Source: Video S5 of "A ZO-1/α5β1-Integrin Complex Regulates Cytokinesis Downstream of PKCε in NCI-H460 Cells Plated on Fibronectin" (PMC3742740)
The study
The authors ask whether the tight junction protein ZO-1, the fibronectin receptor α5β1-integrin and the kinase PKCε have a role in cell division. They use NCI-H460 human non-small cell lung cancer cells plated on fibronectin, silence individual genes with siRNA, and follow the cells by live imaging and in fixed stainings.

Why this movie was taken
It is the control for a companion movie of PKCε-silenced cells. The cells here received control siRNA (label in the frames: "Control sil."). It is a single greyscale panel that looks like transmitted light; no fluorescent marker is described for it, so no protein or DNA is labelled. The methods give a 20× objective, 37°C and 5% CO2 for this kind of time lapse. The printed clock is h:min and runs from 00:00 to 00:22 over 23 frames, about one frame per minute. No scale bar is visible. The cell of interest is near the centre, with neighbouring cells around it.

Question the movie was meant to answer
How does division proceed in a control-silenced cell, in shape and timing, as a reference for cells lacking PKCε?

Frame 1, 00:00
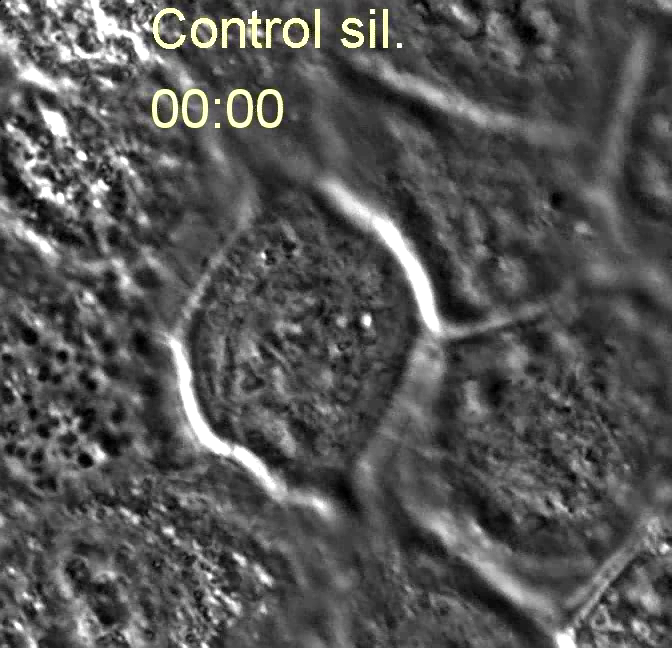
The cell at the centre is a lung cancer cell that has rounded up for mitosis while still wedged among flatter, interphase-like neighbours in a fibronectin-attached sheet. Its border is smoothly convex and bright along two opposite sides, where a tall, steep edge refracts light strongly. Its interior is evenly granular, with no clear nuclear outline or nucleoli, which fits a nuclear envelope that has already broken down. Short streaks inside could be chromosomes or spindle-aligned organelles, but without a DNA label I cannot pick out a metaphase plate or the spindle axis. The cell is therefore probably between prometaphase and early anaphase; no furrow has begun.

In dividing animal cells generally, cortical actomyosin tension and osmotic pressure drive rounding, while integrins keep some hold on the matrix. Once the chromosomes separate, the spindle activates RhoA at the equator, and an actomyosin ring pulls the membrane inward until only a midbody bridge joins the daughters.

The study asks whether ZO-1, α5β1-integrin and PKCε help in this process. This cell received control siRNA, so PKCε should still be present, and the shape and timing of its division set the reference for the silenced cells.

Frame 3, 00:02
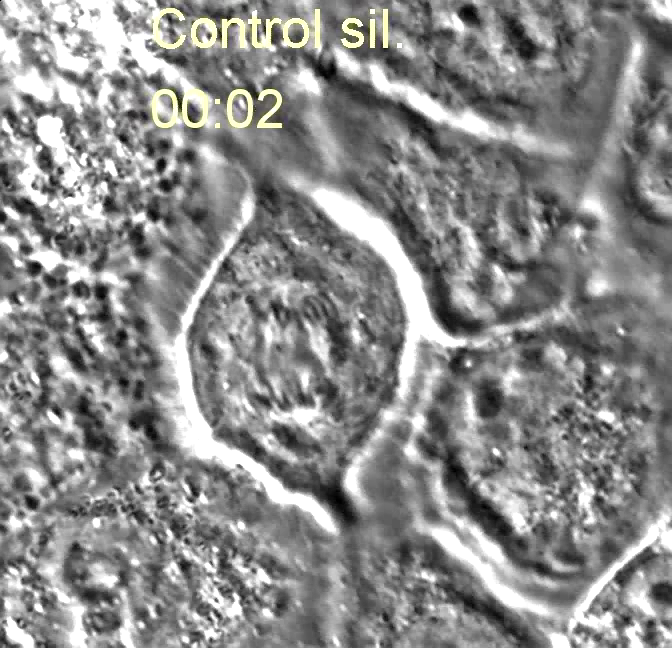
The cell is now in anaphase: its sister chromatids have probably parted, and two chromosome sets are moving toward opposite poles. Two rows of short dark streaks lie across the cell, separated by a clearer zone, and the streaks run roughly along the pole-to-pole direction, as chromosome arms do when kinetochores lead and arms trail. The spindle axis, unreadable earlier, now appears to follow the cell's long axis, toward its two tapered ends.

In human cells generally, the APC/C triggers cohesin cleavage, then kinetochore fibres shorten and the midzone elongates, parting the sets by a few micrometres within minutes. That speed fits anaphase starting near the beginning of the movie, so the central streaks at 00:01 may already be separating arms. Focus and contrast jumped at 00:02, however, so the onset cannot be timed exactly.

The flanks between the sets remain convex: no furrow has formed, though RhoA activation at the equator would be expected soon.

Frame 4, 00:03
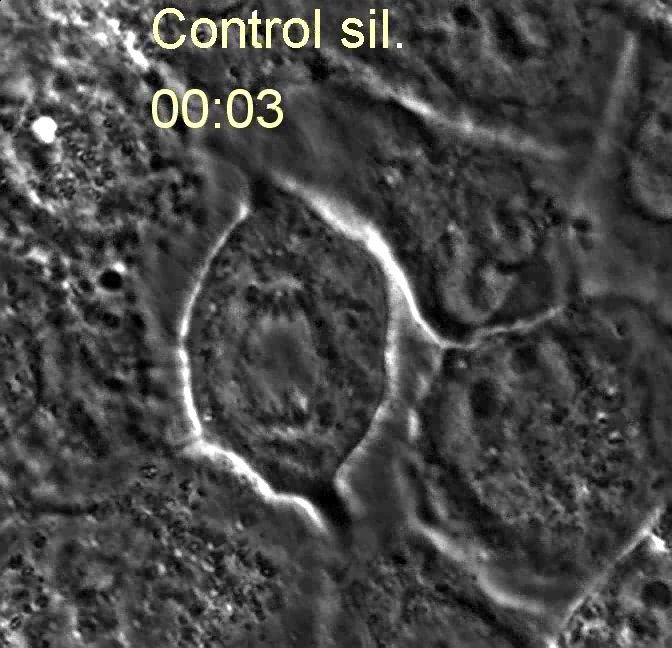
The chromosome sets move further apart as anaphase continues, strengthening the earlier reading. The upper set is now a compact, comb-like band whose teeth point back toward the equator, as trailing arms should. The lower set is blurrier but lies closer to its pole, and the gap between them has grown by roughly a third in about a minute. The cell's tapered ends have hardly moved, so the sets are advancing within a cell of nearly constant length. Kinetochore-fibre shortening and midzone sliding could both contribute; the poles are not visible, so I cannot separate them.

The space between the sets has become smooth and almost granule-free, probably because dense midzone microtubules exclude organelles.

The flank facing the right-hand neighbours has flattened and drawn inward, exposing a thin wedge between the cells, while the opposite flank stays put. This could be early equatorial contraction on one side, or simply loss of close contact there; focus and contrast also changed. Neither flank is indented yet.

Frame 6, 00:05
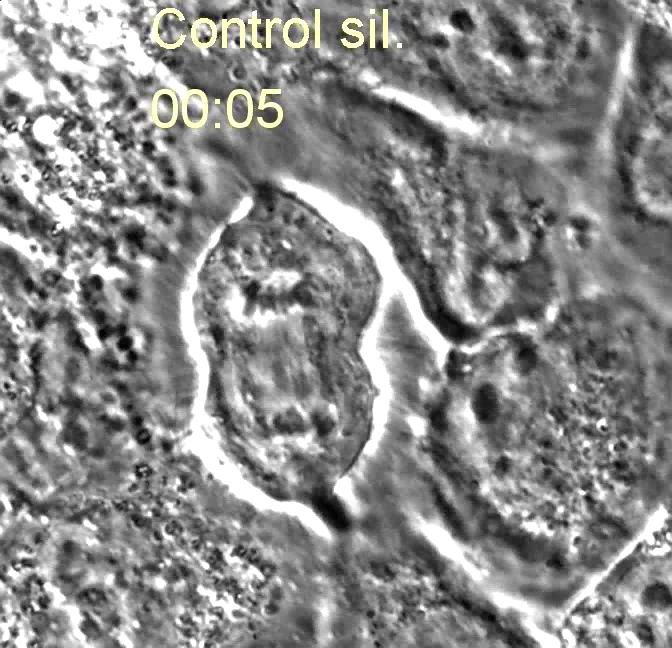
The cell has begun cytokinesis: its equator is contracting while late anaphase finishes. The flank facing the right-hand neighbours, which had a shallow kink at 00:04, is now clearly indented level with the gap between the chromosome sets. This supports reading its flattening at 00:03 as early contraction. The opposite flank is only slightly concave and has moved in about half as far, so the furrow is lopsided rather than strictly one-sided. RhoA-driven actomyosin probably supplies the force; unequal adhesion to neighbours or matrix could explain the lopsidedness, but neither is visible. The waist narrows by about a tenth by 00:04 and a fifth or more by 00:05, though brighter halos at 00:05 blur the exact edge, while the tapered ends stay put and probably remain anchored.

The chromosome sets gain about another tenth in separation by 00:04 and hardly any in the next minute, so their fast movement is largely over. They look more compact, and faint pole-to-pole striations between them are probably midzone microtubule bundles, which in other animal cells help position the furrow. Ingression thus starts two to three minutes after separation was first recognised.

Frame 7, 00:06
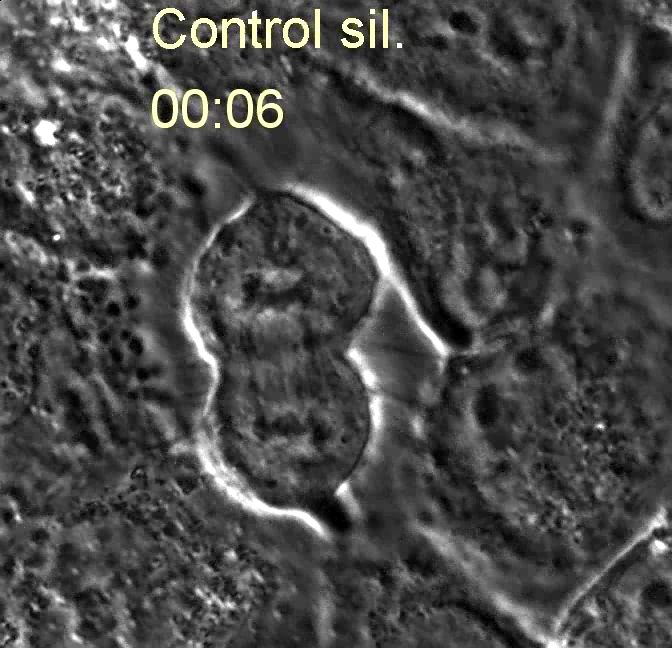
The contractile ring is now working evenly on both sides of the cell, so cytokinesis has moved from a lopsided dent to a true waist. The flank opposite the right-hand neighbours, only slightly concave a minute ago, has folded inward about as far in this minute as the leading side. The waist has lost roughly 12–15% of its width. Equal advance does not erase the earlier difference: the leading flank keeps the head start it gained by 00:05, perhaps from uneven adhesion or ring assembly.

The furrow lies about midway between the chromosome sets, where midzone signals to RhoA would be expected, and faint pole-to-pole striations still cross it. The sets have barely moved, though weaker contrast makes them harder to outline. The future daughters bulge as two rounded lobes, while the cell's tapered ends hold their places, probably by adhesion. Fine strands crossing the gap beside the furrow could be retraction fibres or residual contacts with the neighbour.

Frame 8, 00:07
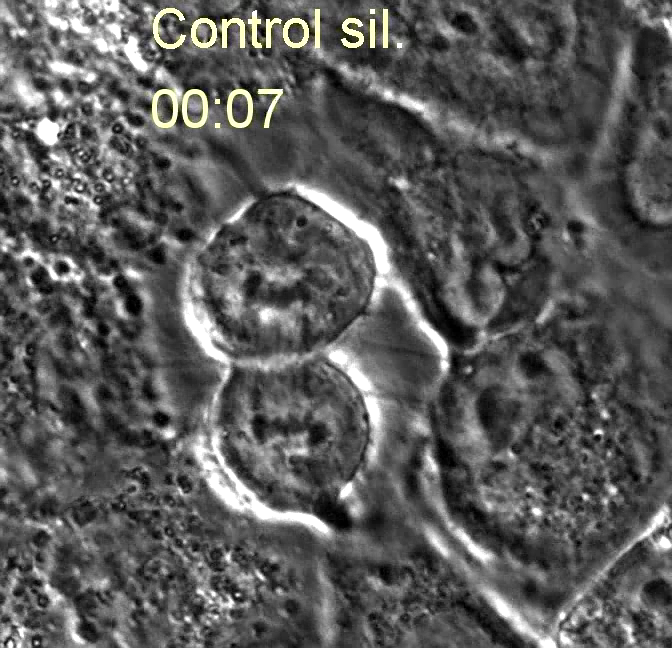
The contractile ring is now closing fast. The waist has lost about a quarter of its width in one minute, against roughly 12–15% in the minute before. Both flanks fold in, but the one facing the right-hand neighbours advances two to three times as far, so the furrow is lopsided again. The future daughters have become two nearly spherical lobes. Actomyosin constriction at the equator, with cortical tension rounding the lobes, would explain this shape.

A continuous bright seam now curves across the waist from one furrow tip to the other. It is probably the furrow membrane cutting in from above or below, with one lobe slightly overhanging the other. It does not show that the daughters have separated, because a cytoplasmic bridge could lie beneath it, and focus also changed.

The chromosome sets stay about the same distance apart as dense transverse bars, so poleward movement has essentially stopped, as expected at the anaphase–telophase transition; no nuclear outline is visible. The lower tapered end holds its place, and fine strands still span the gap beside the furrow, so some outside attachments probably persist.

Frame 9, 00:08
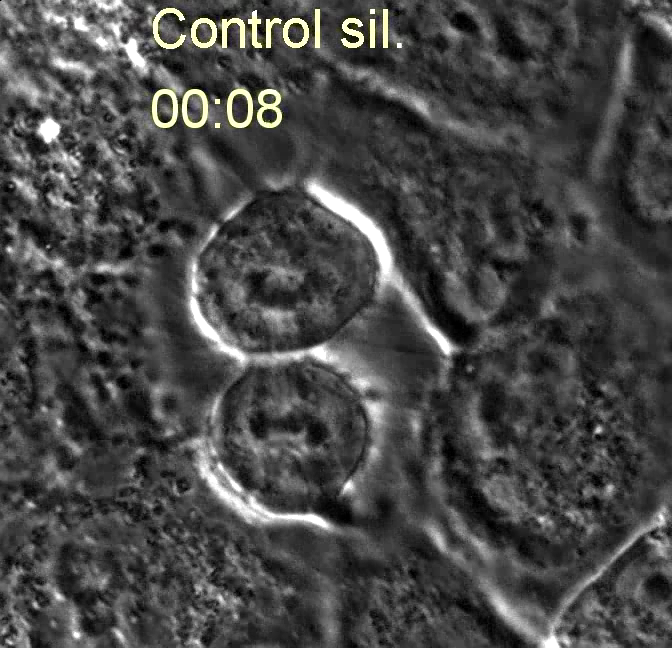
The contractile ring keeps closing: the waist has lost roughly 30% of its remaining width in a minute. In absolute terms this matches the advance of the minute before, so constriction stays fast without accelerating. Both flanks now contribute about equally, and the one opposite the right-hand neighbours folds in at a sharper angle. That late-starting flank has picked up speed, but it has still travelled less overall than the leading one.

The seam between the lobes is shorter, straighter and more continuous, as expected if furrow membrane is cutting deeper, though the daughters probably still share cytoplasm beneath it. Faint pole-to-pole striations beside the furrow could be midzone microtubules being gathered into a narrower bundle.

The chromosome sets have not moved further apart. The upper one now looks like a shallow cup opening toward its pole, a common late anaphase–telophase shape when chromosomes pack around a pole, while the lower remains a bar with dense ends. Neither shows a nuclear outline. The lobes stay round, and the lower tapered end is still present, though shorter.

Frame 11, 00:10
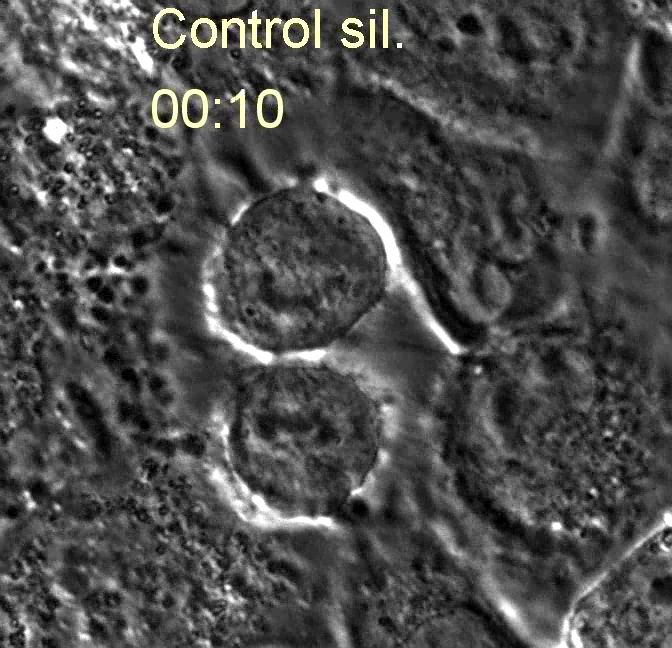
The contractile ring is close to the end of its fast closure, and the two future daughters now meet only across a short, narrow neck. Over these two minutes the waist loses more than half of its width, with both flanks contributing about equally. By 00:10 a dark break opens in the bright seam between the lobes, probably the neck itself coming into view. At 00:09 fine striations in the lower daughter fan in toward the neck, which supports the idea that the furrow is gathering midzone microtubules into a bundle, the likely forerunner of the midbody. No midbody is distinguishable yet, and cytoplasm probably still connects the daughters.

Both chromosome masses stay in place but become fainter and less sharply bounded, the upper one still a shallow cup. Early telophase decondensation could explain this, but focus also drifted, and no nuclear outline is visible.

The lower daughter also gives up its tapered end: the dark foot that had reached outward until 00:08 is replaced by a small round dark body just outside the rim. The foot has probably been withdrawn, and the body could be a bleb or a remnant of the attachment. The lobes remain round with no sign of respreading, so cortical tension probably stays high while the neck narrows.

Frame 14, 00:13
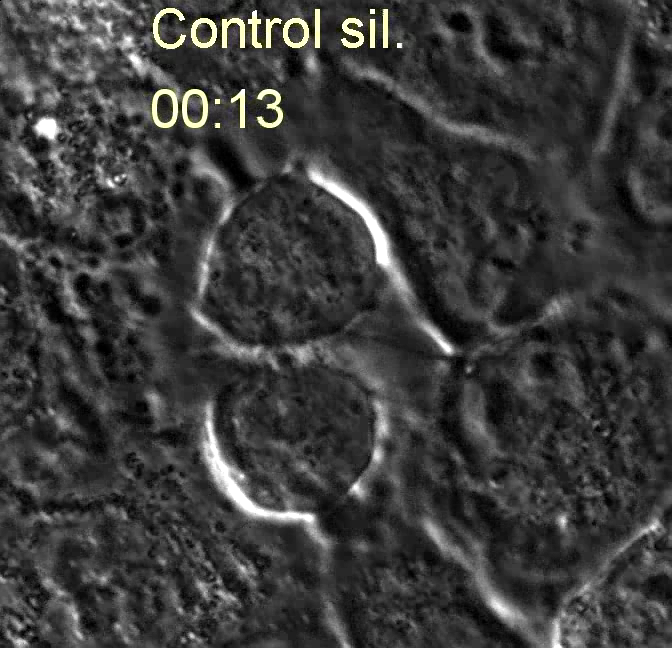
The daughters have finished the rapid phase of furrowing and are joined by a narrow neck. At 00:11 and 00:12 a dark break, about a tenth of a daughter's width or less, interrupts the bright seam near its middle, and it barely changes width afterwards. By 00:13 the facing membranes bound a slightly wider strip crossed by short, fine threads, with the dark neck among them; the threads could be membrane tethers or retraction fibres. No midbody stands out. Abscission cannot be inferred, since in HeLa cells it takes about an hour (PMC9730121). Reaching this narrow bridge took six to seven minutes from the first clear indentation.

The lower chromosome bar persists at 00:11, fades at 00:12 and is lost in even granularity by 00:13; the upper mass fades earlier. Telophase decondensation is likely, though the focus shift at 00:13 may exaggerate it, and no nuclear outline is visible.

The upper daughter changes from round to broad-based, with a corner beside the former furrow. This may be the first cortical relaxation or matrix re-attachment, but it appears only at 00:13. The lower daughter stays rounded.

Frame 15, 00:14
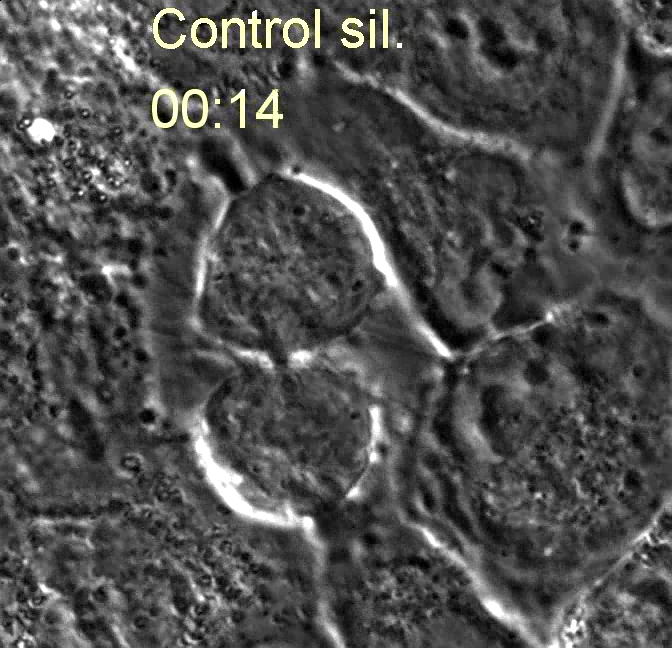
The daughters are still joined by their narrow intercellular bridge, which now stands out most clearly. A short dark neck, less than a tenth of a daughter's width, interrupts the bright seam between them, with furrow membrane on both sides. It has kept about the same width and place since 00:12, so constriction has levelled off into a stable bridge. It lies near the middle of the daughters' facing sides, so the two-sided ingression ended almost centred despite its lopsided start. The neck probably holds the compacted midzone microtubules, and a dark streak leads from it into the upper daughter, but no midbody density is resolved.

The upper daughter keeps its corner beside the former furrow, which makes a real shape change more likely than a single-frame effect. Thin, finely striated sheets flank the furrow region on both sides and are clearer in this focus. They could be matrix-attached lamellae or retraction fibres from the daughters, or neighbours' edges; one minute does not establish spreading. The lower daughter stays round, and neither shows a nuclear outline.

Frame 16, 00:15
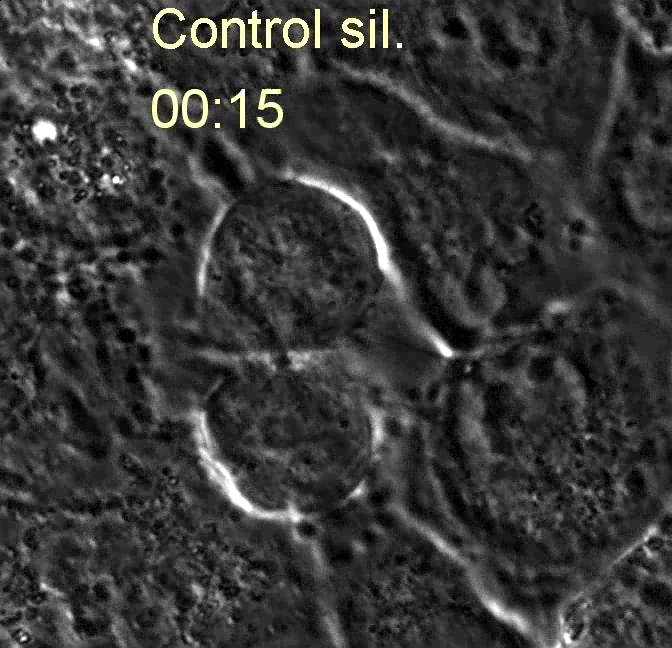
The daughters stay joined by a narrow bridge, and cytokinesis advances little in this minute. The dark neck sits at the same central spot and looks slightly smaller, while the bright seam around it fades. Neighbours' borders also dim, so a focus shift could explain both changes, and neither shows further closure or abscission. The neck's fixed place over several minutes does support reading it as a persistent bridge.

The upper daughter may be starting to flatten beside the former furrow, on the side away from the right-hand neighbours. Its steep, bright rim now ends higher, and below that its granular body grades into the thin sheet instead of ending at a sharp corner. That would fit local loss of cortical tension and matrix-attached spreading, although defocus could mimic it. The rest of its outline holds.

The lower daughter remains round. The outer rim facing away from those neighbours resolves into several fine parallel lines, perhaps membrane folds or closely apposed cell edges. No nuclear outline is visible in either daughter.

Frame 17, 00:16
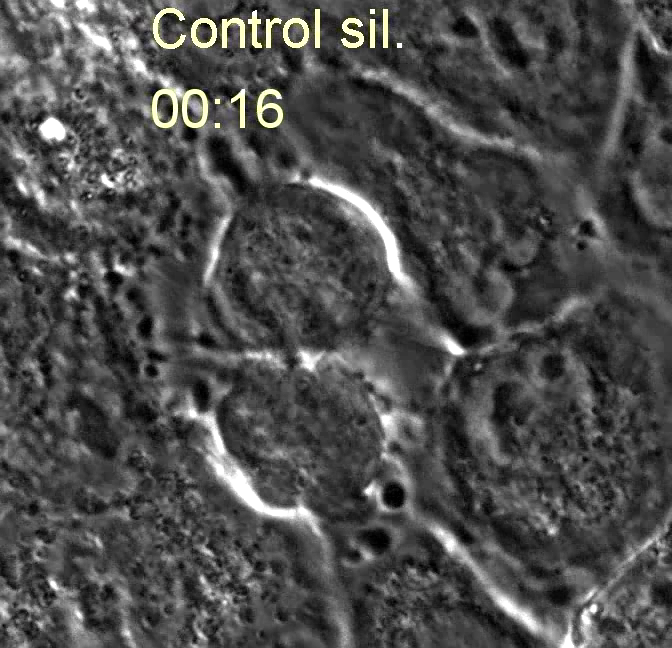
The daughters remain joined, and the bridge looks stable rather than closing further. The dark neck keeps its central place and roughly its width, as it has since 00:12, and the furrow membrane beside it is sharper again. A faint dark streak runs from the neck into the upper daughter, probably the midzone microtubule bundle entering the bridge; no midbody density is resolved and nothing indicates abscission.

With focus improved, the upper daughter's flank away from the right-hand neighbours can be followed below its bright rim as a fainter, curved contour reaching the furrow. This weakens my 00:15 reading of flattening there: the body is still rounded, with a thin sheet outside it. Toward the right-hand neighbours, the daughter's crisp lower contour has softened into a grey sheet, and the bright edge leading to the neighbours' junction has lost about a third of its brightness since 00:13. The daughter may be starting to spread there, though the sheet could be a neighbour's.

The lower daughter's margin becomes active at its far end, where two large round dark bodies with bright halos now lie outside the cell body. Blebs, in which pressure pushes membrane outward, are the likeliest reading; they are known to relieve pressure at the poles of dividing cells (PMC7423972). Smaller profiles along the flank facing the neighbours could be blebs too. Neither daughter shows a nuclear outline.

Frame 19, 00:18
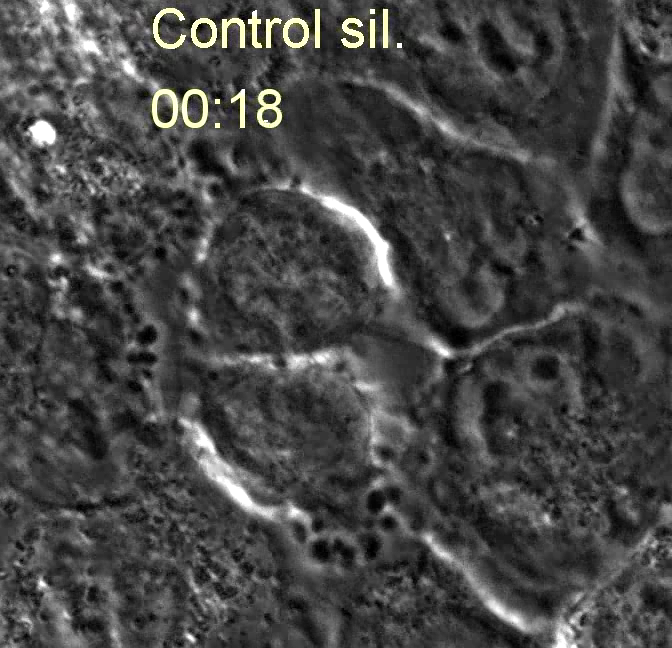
The daughters begin to show signs of re-spreading while still joined. Toward the right-hand neighbours, the grey sheet beside the upper daughter now fills the upper part of the gap, where a smooth, clear space lay until about 00:14. A dark line running to the neighbours' junction bounds it, along the course of an earlier fine strand. The daughter is probably extending a thin lamella along old retraction fibres, although a neighbour's lamella entering the gap would look alike.

On the opposite flank, the upper daughter's continuous bright rim shortens at 00:17 and breaks into beads by 00:18. Local cortical relaxation could do this, but focus softens in the same frame and is at least as likely a cause.

The bridge keeps its place and width between closely apposed faces; no midbody or abscission is visible.

Round dark bodies around the lower daughter's far end change size, number and position each minute, with two large ones at 00:17 giving way to a cluster of smaller ones. Focus alone is therefore a weak explanation. They are darker than their surroundings and ringed by bright halos, so cytoplasm-filled blebs at an active margin fit best; fluid-filled vesicles usually look pale in this kind of contrast, if it is positive phase contrast. Neither daughter shows a nuclear outline.

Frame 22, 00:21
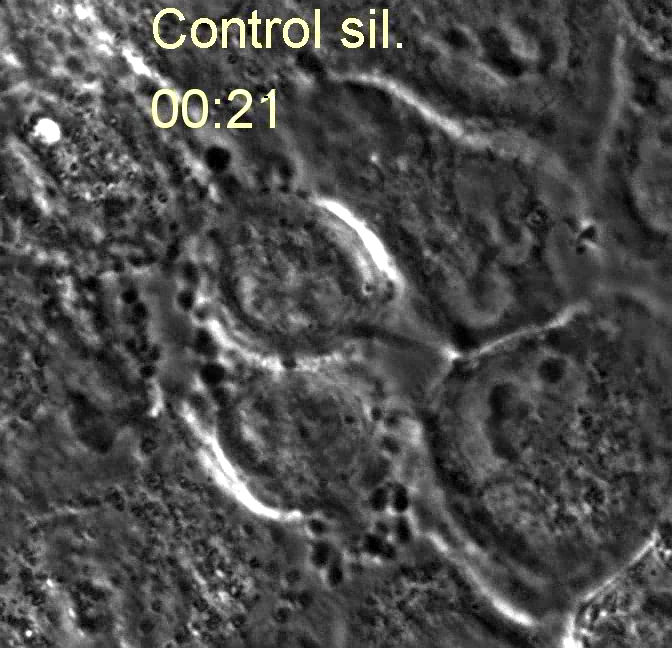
The daughters remain joined, and their margins are becoming more active while their central bodies stay rounded. At 00:19 the upper daughter shows a nearly circular outline with a continuous bright rim, so its body has not flattened on the flank away from the right-hand neighbours.

The better evidence for early re-spreading lies toward those neighbours. The thin sheet beside the upper daughter persists in the upper part of the gap through all three minutes, bounded by a dark line that is sharpest at 00:19. The daughter's single steep edge also resolves into two lines with a paler strip between them at 00:20 and 00:21. This could be a lower shelf forming around the body, but a tall rounded rim can give a double line through focus alone.

The lower daughter's far end keeps remodelling: a row of large dark bodies at 00:19 becomes clusters by 00:20 and 00:21. Similar bodies appear along the upper daughter's opposite flank and beside the furrow. Their round shape, bright halos and turnover within a minute fit blebs best, although some may belong to neighbours, which carry similar bodies.

The bridge keeps its dark neck in the centre, with no abscission visible. The upper daughter's interior grows patchier, which could reflect nuclear reassembly, but no nuclear envelope can be outlined.

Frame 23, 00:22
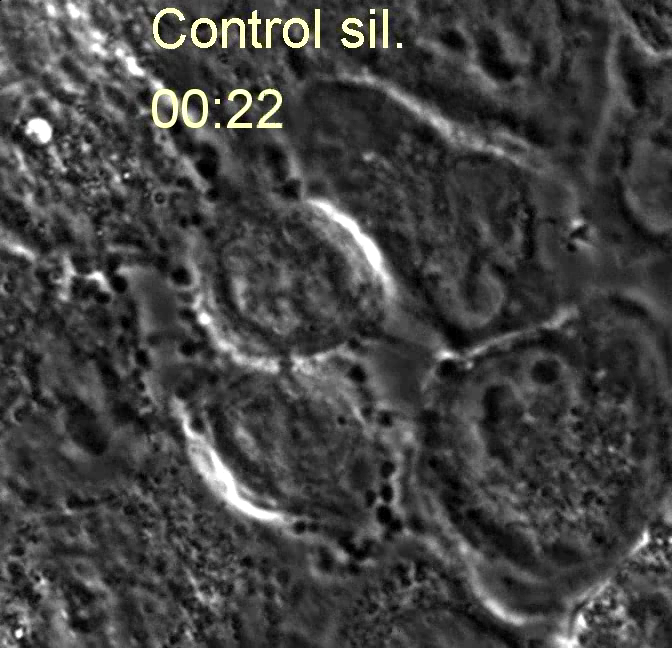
The daughters end the movie still joined by their bridge, in early re-spreading rather than as two separate cells. The dark neck keeps its central place between bright furrow membranes at 00:22, and neither a midbody density nor abscission is visible. Both central bodies stay rounded. The margins are the active part: the dark bodies along the lower daughter's side facing the right-hand neighbours rearrange within the minute, and one now sits beside the furrow. They are probably blebs, though dense organelles remain possible. The lower daughter's opposite rim parts into lines around a pale strip, perhaps a fold or low shelf. The thin sheet between the upper daughter and those neighbours is still in place.

As a control reference, this cell goes from recognisable anaphase to a clear furrow in about three minutes, and to a narrow bridge about six to seven minutes later. The bridge then keeps nearly the same width for about ten minutes, so ring closure and final separation are clearly distinct steps here: the first is quick, the second has not happened by the end.

